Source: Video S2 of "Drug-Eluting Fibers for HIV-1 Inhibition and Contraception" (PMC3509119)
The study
The authors make polymer nanofiber meshes meant to deliver antiviral and contraceptive agents to the vagina. As part of this they test candidate non-hormonal agents, including glycerol monolaurate (GML), on human sperm.

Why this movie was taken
It belongs to a set of four clips of sperm mixed with PBS, nonoxynol-9 (N-9, an existing contraceptive detergent) or GML at 0.5% or 0.05%. By file order and caption this is the N-9 clip: 10 µL of 0.4% wt/vol N-9 added to 10 µL of swim-out human sperm (a fraction enriched for motile sperm), under a coverslip sealed with nail polish to prevent streaming. The treatment is not certain: the main text cites Video S2 as a GML clip, and no label in the frames settles it. Single grey panel, no stain or fluorescent marker; the methods describe phase contrast. The caption gives 100x magnification. The clip is said to show the sample after 5 minutes of imaging; frame interval and scale are not given.

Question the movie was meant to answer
What is the motility of the sperm at this time after the agent was added?

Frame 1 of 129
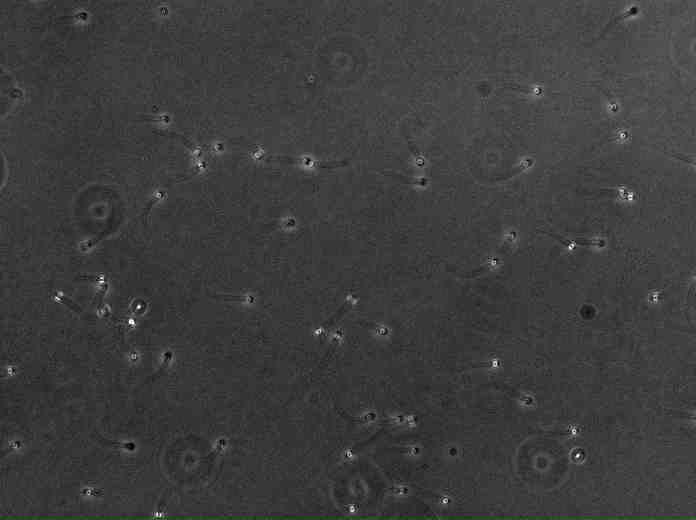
These are human sperm, each a compact head carrying the nucleus and acrosome, a midpiece packed with mitochondria, and a long flagellum. In a working cell, dynein motors spend ATP to slide the axoneme's microtubules and send bends down the tail, while an intact plasma membrane holds the ATP in and maintains the ion gradients that set pH and calcium for beating. The experiment tests whether that engine survives a membrane-active agent. N-9, the likely treatment here at about 0.2% after mixing, is a detergent that disrupts sperm membranes; in other work 0.025% stopped all motility within 20 seconds (PMC8956826). GML is also amphiphilic but visibly precipitates above about 0.02% in saline (PMC12668138), and the study's two GML clips are littered with fine particles. This field has very few, which favours N-9 without proving it.

About five minutes into exposure, the cells still look whole at this resolution: refractile heads remain attached to faint tails, with no obvious mass breakup, though phase contrast cannot show whether membranes are leaky. Most discernible flagella are straight or gently curved rather than thrown into deep bends, which fits stalled axonemes, but one frame could also catch shallow beats. Many tails trail the same way from their heads, perhaps aligned by flow during mixing. A few cells lie touching, which may be chance overlap or sticking. Motility itself must be judged from whether heads advance and tails bend in later frames.

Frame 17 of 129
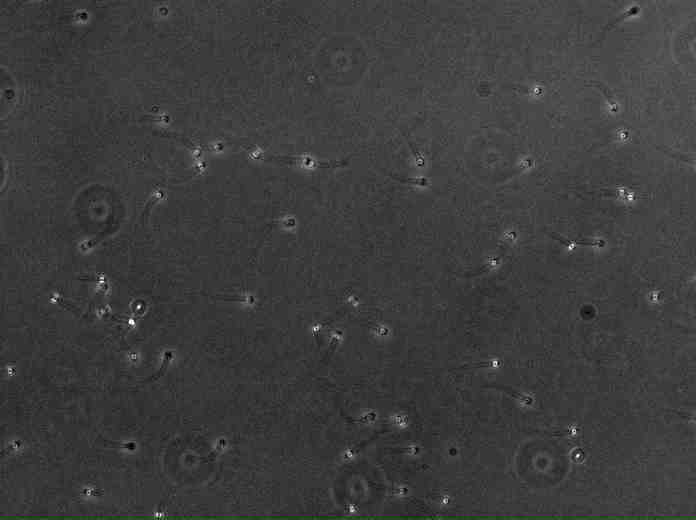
The sperm have essentially no progressive motility: nearly every head stays where it was, and no cell swims across the field. In other work, progressively motile human sperm swim at about 50 µm/s (PMC4031982), some ten head lengths per second, so even a brief interval at ordinary video rate should show displacement, though the frame interval here is unknown. Most readable flagella keep the same gentle curve, with no bend travelling toward the tip. This strengthens the stalled-axoneme reading. Tails that look clearer or fainter do not by themselves show beating, since their contrast is near the noise.

A few cells do move slowly. The outermost sperm of the left group and one cell in the central cluster shift by about half a head width; the central cell also begins to pivot, swinging its tail as a stiff whole. In the lower-centre group one loose head slides about a head width onto its neighbour, so the pair now looks merged. Fixed neighbours do not rule out fluid movement, because cells stuck to the glass would stay put while loose ones are carried. The immobility fits detergent-driven loss of ATP and ion gradients, but does not prove death.

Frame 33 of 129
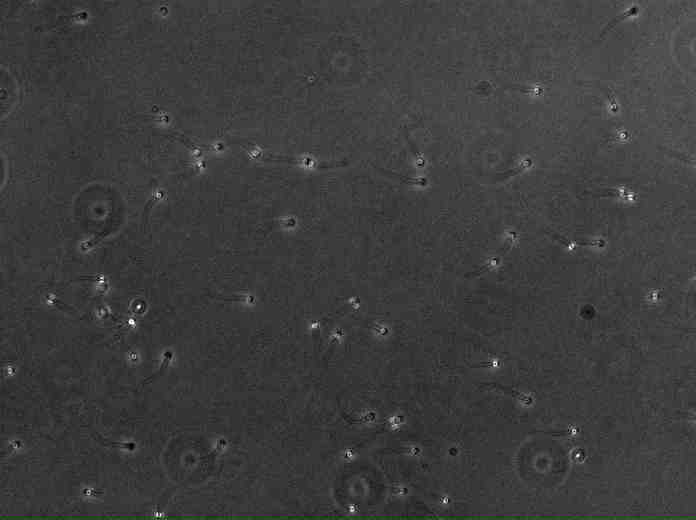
The sperm remain immobilised. Nearly all heads hold their positions and the readable flagella keep their gentle curves, with no bend travelling toward a tip, so there is still no sign of dynein driving a coordinated beat.

The few shifts look like slow, passive drift. The outermost sperm of the left group creeps about half a head width outward, without visible beating, and the overlapping head in the lower-centre group slides nearly a head width the same way at the steady pace it had before. A round body at the left edge, with no visible tail, drifts in that direction too and is now leaving the field, which favours weak fluid movement over swimming. One cell in the central cluster shifts by less than half a head width.

Unequal movement among neighbours is expected if some cells are stuck to the glass and others are loose. Adhesion is probable but not shown, and it could stop a head advancing but not a live tail from lashing. Very weak twitching remains possible, and death is not established.

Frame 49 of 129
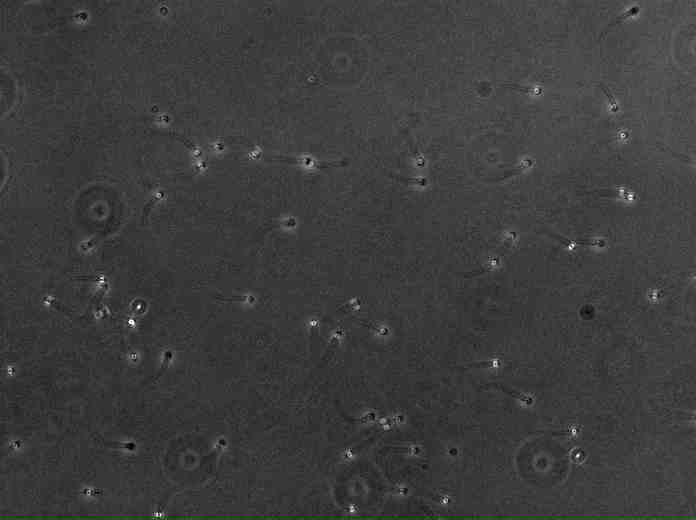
The sperm remain immobilised, and the one clear change, in the lower-centre group, looks like passive transport. The head that overlapped its neighbour has slid about a head length clear of it and now lies between that neighbour and the next sperm. It moved steadily and in much the same direction as the earlier drift, while both neighbours held still. Its flagellum points ahead of it, obliquely along the direction of travel, so this cell is moving tail first, opposite to the way a human sperm normally swims. The tail keeps one shallow curve as it goes, and there is no head yaw. Weak fluid movement explains this much better than dynein-driven thrust, though a faint beat near the noise cannot be excluded.

The separation supports an overlap reading of the merged heads: these two cells had not fused or stuck firmly together. The neighbours are probably held by the glass while this cell is loose. Elsewhere the heads hardly shift, apart from the left group's outermost sperm and a central cell that is still slowly pivoting, and the tails keep their gentle curves, so motility still appears essentially absent. That fits membrane damage and failed energy supply, but neither is measured here.

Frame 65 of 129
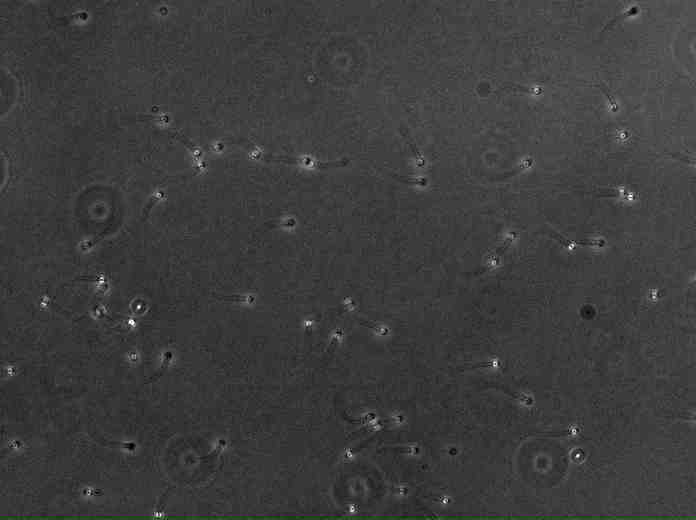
The sperm remain immobilised, and this interval adds good evidence that the remaining movement is passive. Several loose cells creep the same way by roughly half to one head width: the outermost sperm of the left group, two in the central cluster, and the drifting cell in the lower-centre group, which has now reached its other neighbour.

Their direction ignores their own orientation. The outermost left sperm trails its tail behind it, the lower-centre cell travels tail first, one central sperm with its tail lying across the drift moves sideways, and another shifts partly toward its own tail. Dynein-driven bends would push each sperm roughly head first, so a weak shared fluid movement explains this better. Other cells in the same clusters stay put, probably held by the glass; unequal drift may reflect different heights or partial tethering.

Several flagella look clearer, but they keep their shape and show no travelling bend. Progressive motility is therefore still absent, consistent with failed axonemal power, though faint twitching, viability and the agent remain unresolved.

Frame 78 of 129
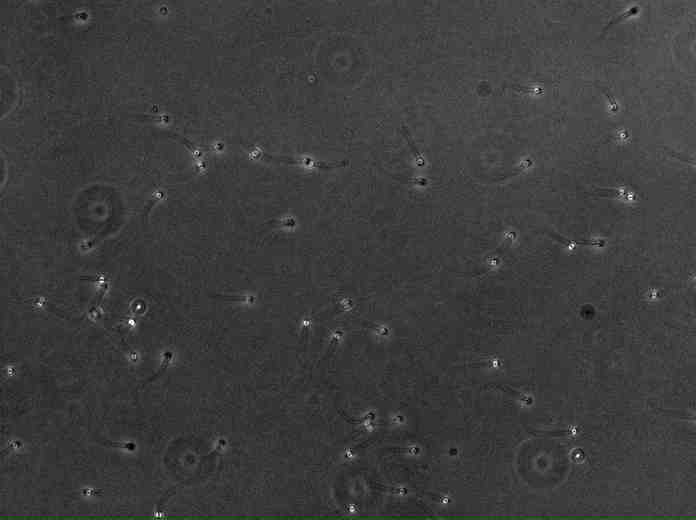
The sperm remain immobilised, and the same slow, passive drift continues. The loose cell in the lower-centre group slides gradually by a little under a head width, so its head now lies just below the neighbour it had reached. That neighbour hardly moves, so their contact has not firmly stopped the loose cell, as expected if the two are merely overlapping, perhaps at slightly different depths.

In the left group, the outermost sperm and one inner cell creep the same way by about half a head width; two central cells move less. Because these separate cells share a direction and show no darting or head yaw, weak fluid movement still explains the drift better than flagellar thrust.

Readable flagella keep their gentle curves without a travelling bend, and no cell has recovered progressive motility. This persistence fits lost ATP supply or ionic control, but the frames measure neither, nor do they identify the agent.

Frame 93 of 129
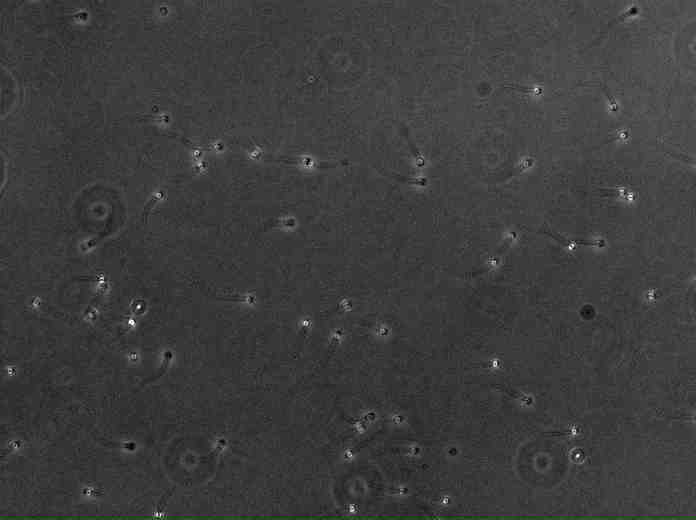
The sperm remain immobilised, and loose cells are still being carried passively. The travelling sperm in the lower-centre group creeps on by a little under a head width and has begun to pass the neighbour it lay beneath, while that neighbour stays put. Having separated from one cell and now sliding by another, it shows that touching heads here are not necessarily agglutinated; the fixed cells are more likely held by the glass than by each other.

The new event is in an isolated sperm on the opposite side of the field. Almost motionless until now, it abruptly sets off at about frame 87 and moves steadily in the shared drift direction. The cells already drifting do not change pace then, so this looks like a cell coming loose from the glass rather than a new current or a restarted engine. The outermost and one inner sperm of the left group drift the same way by about half a head width. This agreement across the chamber favours weak fluid movement over separate flagellar efforts.

No readable flagellum carries a travelling bend, so coordinated dynein-driven beating has not visibly resumed. Failed energy supply or ionic control remains a probable cause, unmeasured here.

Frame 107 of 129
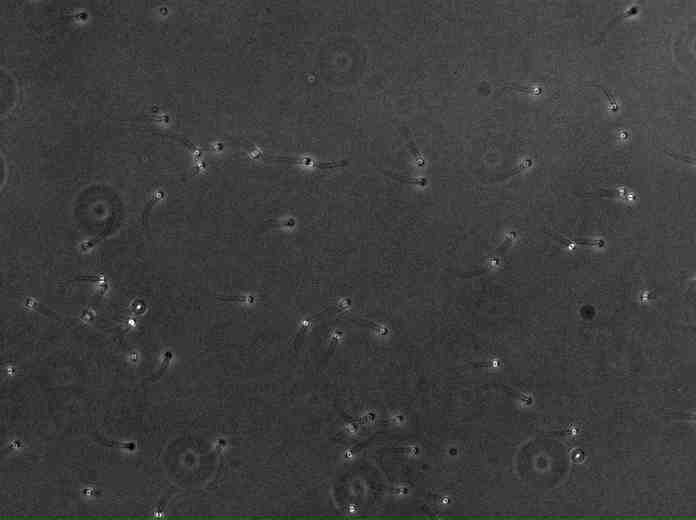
The sperm remain immobilised, and the only clear movement is still slow, passive transport of loose cells. The travelling sperm in the lower-centre group has slid on by nearly a head width and is emerging beyond the neighbour it was passing, which has hardly moved. It has now gone by both sperm it overlapped without dragging either along, so those contacts were not firm agglutination.

The isolated sperm on the opposite side of the field creeps the same way by over half a head width, somewhat farther than the outermost sperm of the left group. The shared direction and steady pace of such distant cells strengthen the case for weak chamber-wide fluid movement over residual dynein thrust; their different speeds may reflect different heights above the glass.

More of the flagella in the central cluster can be traced here, but as image contrast varies they keep the same gentle curves, with no travelling bend. One central sperm whose head has stopped drifting now lies with its tail swung closer to the drift direction, turned as a stiff whole. Coordinated beating has therefore not visibly resumed, as expected if the axonemes lack ATP or proper ionic control, though neither is measured.

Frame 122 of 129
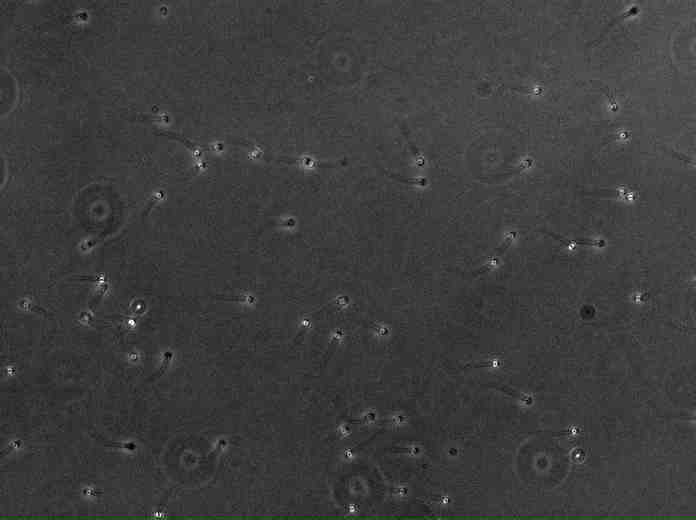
The sperm remain immobilised, and the loose cells keep drifting as before. The travelling sperm in the lower-centre group slides about another head width and now lies clear of the neighbour it passed. The outermost sperm of the left group and the isolated cell across the field creep the same way by over half a head width.

Most of the fixed sperm, over four in five of those whose tails can be read, have tails pointing broadly in this drift direction. That suggests a weak current passing cells held at the head, with passive flagella trailing downstream like weather vanes, and supports the early guess of flow alignment. One central sperm showed such a turn during the clip, its tail swinging by roughly 45 degrees toward the drift direction without changing its curve. The outermost left cell drifts roughly head first, so it alone cannot exclude weak thrust, but the lower-centre traveller moves tail first in the same direction, which is strong evidence for passive transport.

No readable flagellum shows a travelling bend, so progressive motility appears absent throughout the clip so far. Membrane damage with loss of ATP or ion gradients is a probable cause; viability and the agent's identity remain unresolved.

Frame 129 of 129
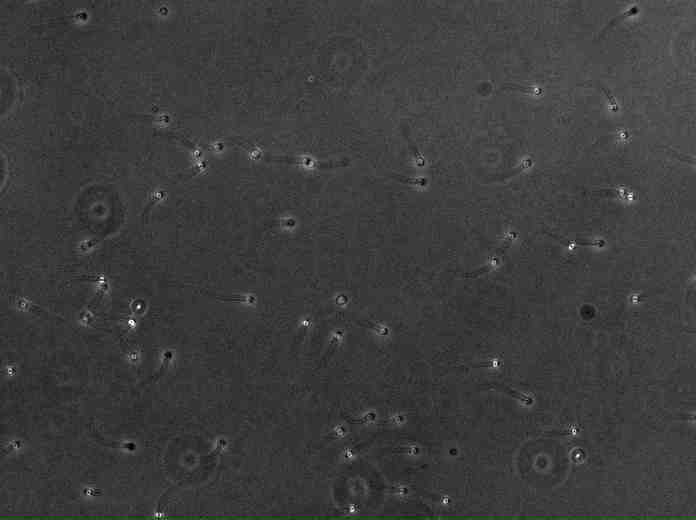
The sperm end the clip still immobilised. The travelling sperm in the lower-centre group, the outermost sperm of the left group and the isolated cell across the field each creep less than half a head width in the shared drift direction, while most other heads stay put. Sealing the coverslip probably left a little fluid movement.

Readable flagella keep their gentle curves without a travelling bend. Axonemes stripped of ATP can lock in rigor, with dynein bound to the microtubules and existing bends preserved, but a tail that still has ATP may also fall quiescent when ion control fails. These shallow curves fit either state, so ATP loss remains a probable explanation rather than a finding.

For the question asked, progressive motility is effectively zero among the sperm visible throughout this clip, with faint twitching not excluded. The study's PBS clip is the comparison: many sperm there swim across the field with beating tails, covering roughly ten times the distance per frame of the fastest drifter here. Handling and the sealed chamber alone therefore do not explain the arrest. Detergent permeabilisation by N-9 would, and the near absence of the particles seen in the GML clips favours that agent, but viability remains unproven.

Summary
A human sperm swims when ATP-powered axonemal dyneins send bends down its flagellum, inside a membrane that retains ATP and controls calcium and pH. Here, reportedly about five minutes into imaging, that system produces no visible propulsion. From frame 1 to 129 (real duration unknown), most heads hold position and readable tails keep gentle curves, with no travelling bend. Heads and tails stay joined at this resolution.

The remaining movement looks passive. One lower-centre sperm separates from a neighbour by frame 49, passes another by frame 107 and lies clear by frame 122, travelling several head widths at constant pace, tail first and with an unchanging tail curve, without dragging either neighbour along. The outermost left sperm creeps the same way throughout with its tail trailing behind, while an isolated cell across the field sets off abruptly at about frame 87. Oppositely oriented cells moving together are best explained by weak fluid movement past cells probably held by glass. Failure of ATP supply or ionic control after membrane damage is plausible, but unmeasured.

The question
Progressive motility is effectively zero among the sperm visible in this clip. The movie answers that clearly: frames 1, 33, 78, 107 and 129 show most heads fixed and no cell swimming away, while the few drifting cells creep slowly in a shared direction. In the study's PBS clip many sperm swim with beating tails and cover roughly ten times the distance per frame of the fastest drifter here (frame intervals are not given), so the arrest is not explained by handling alone. Total motility is answered less completely: the tails of fixed cells vary no more than the background, but weak twitching below the image noise cannot be excluded. The agent is not labelled. Rapid immobilisation by N-9 fits (in other work, within 20 seconds at about one eighth of this concentration, PMC8956826), and this field has few of the particles that litter both GML clips, as expected since GML precipitates in saline (PMC12668138). N-9 is therefore favoured, not proven. Immobility also does not prove death.

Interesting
1. Some sperm appear to change hold on the glass. The isolated cell is nearly fixed, then starts suddenly at about frame 87 while cells already drifting keep their pace; one central cell's head drifts until about frame 75, then stops. This suggests weak, reversible adhesion rather than a change in flow. Confidence is high for the motion, moderate for adhesion. Test: track sperm and inert beads on coated and non-stick glass.

2. Over four in five fixed sperm with readable tails have tails pointing broadly downstream along the drift. They may be passive weather vanes: one central sperm swings its stiff tail by roughly 45 degrees toward the drift direction during the clip. Others may have turned upstream while still alive, as motile human sperm do in flow (PMC4031982, PMC4804285). Confidence is high for alignment, moderate for passive turning in the central cell, low for the rest. Test: reverse a controlled flow before and after arrest.

3. Tails keep shallow curves. ATP-depleted axonemes could be in rigor, or ATP-supplied ones quiescent. The movie cannot decide. Test: measure ATP and membrane permeability, then add Mg-ATP; renewed beating in permeabilised cells would show the dyneins survived.

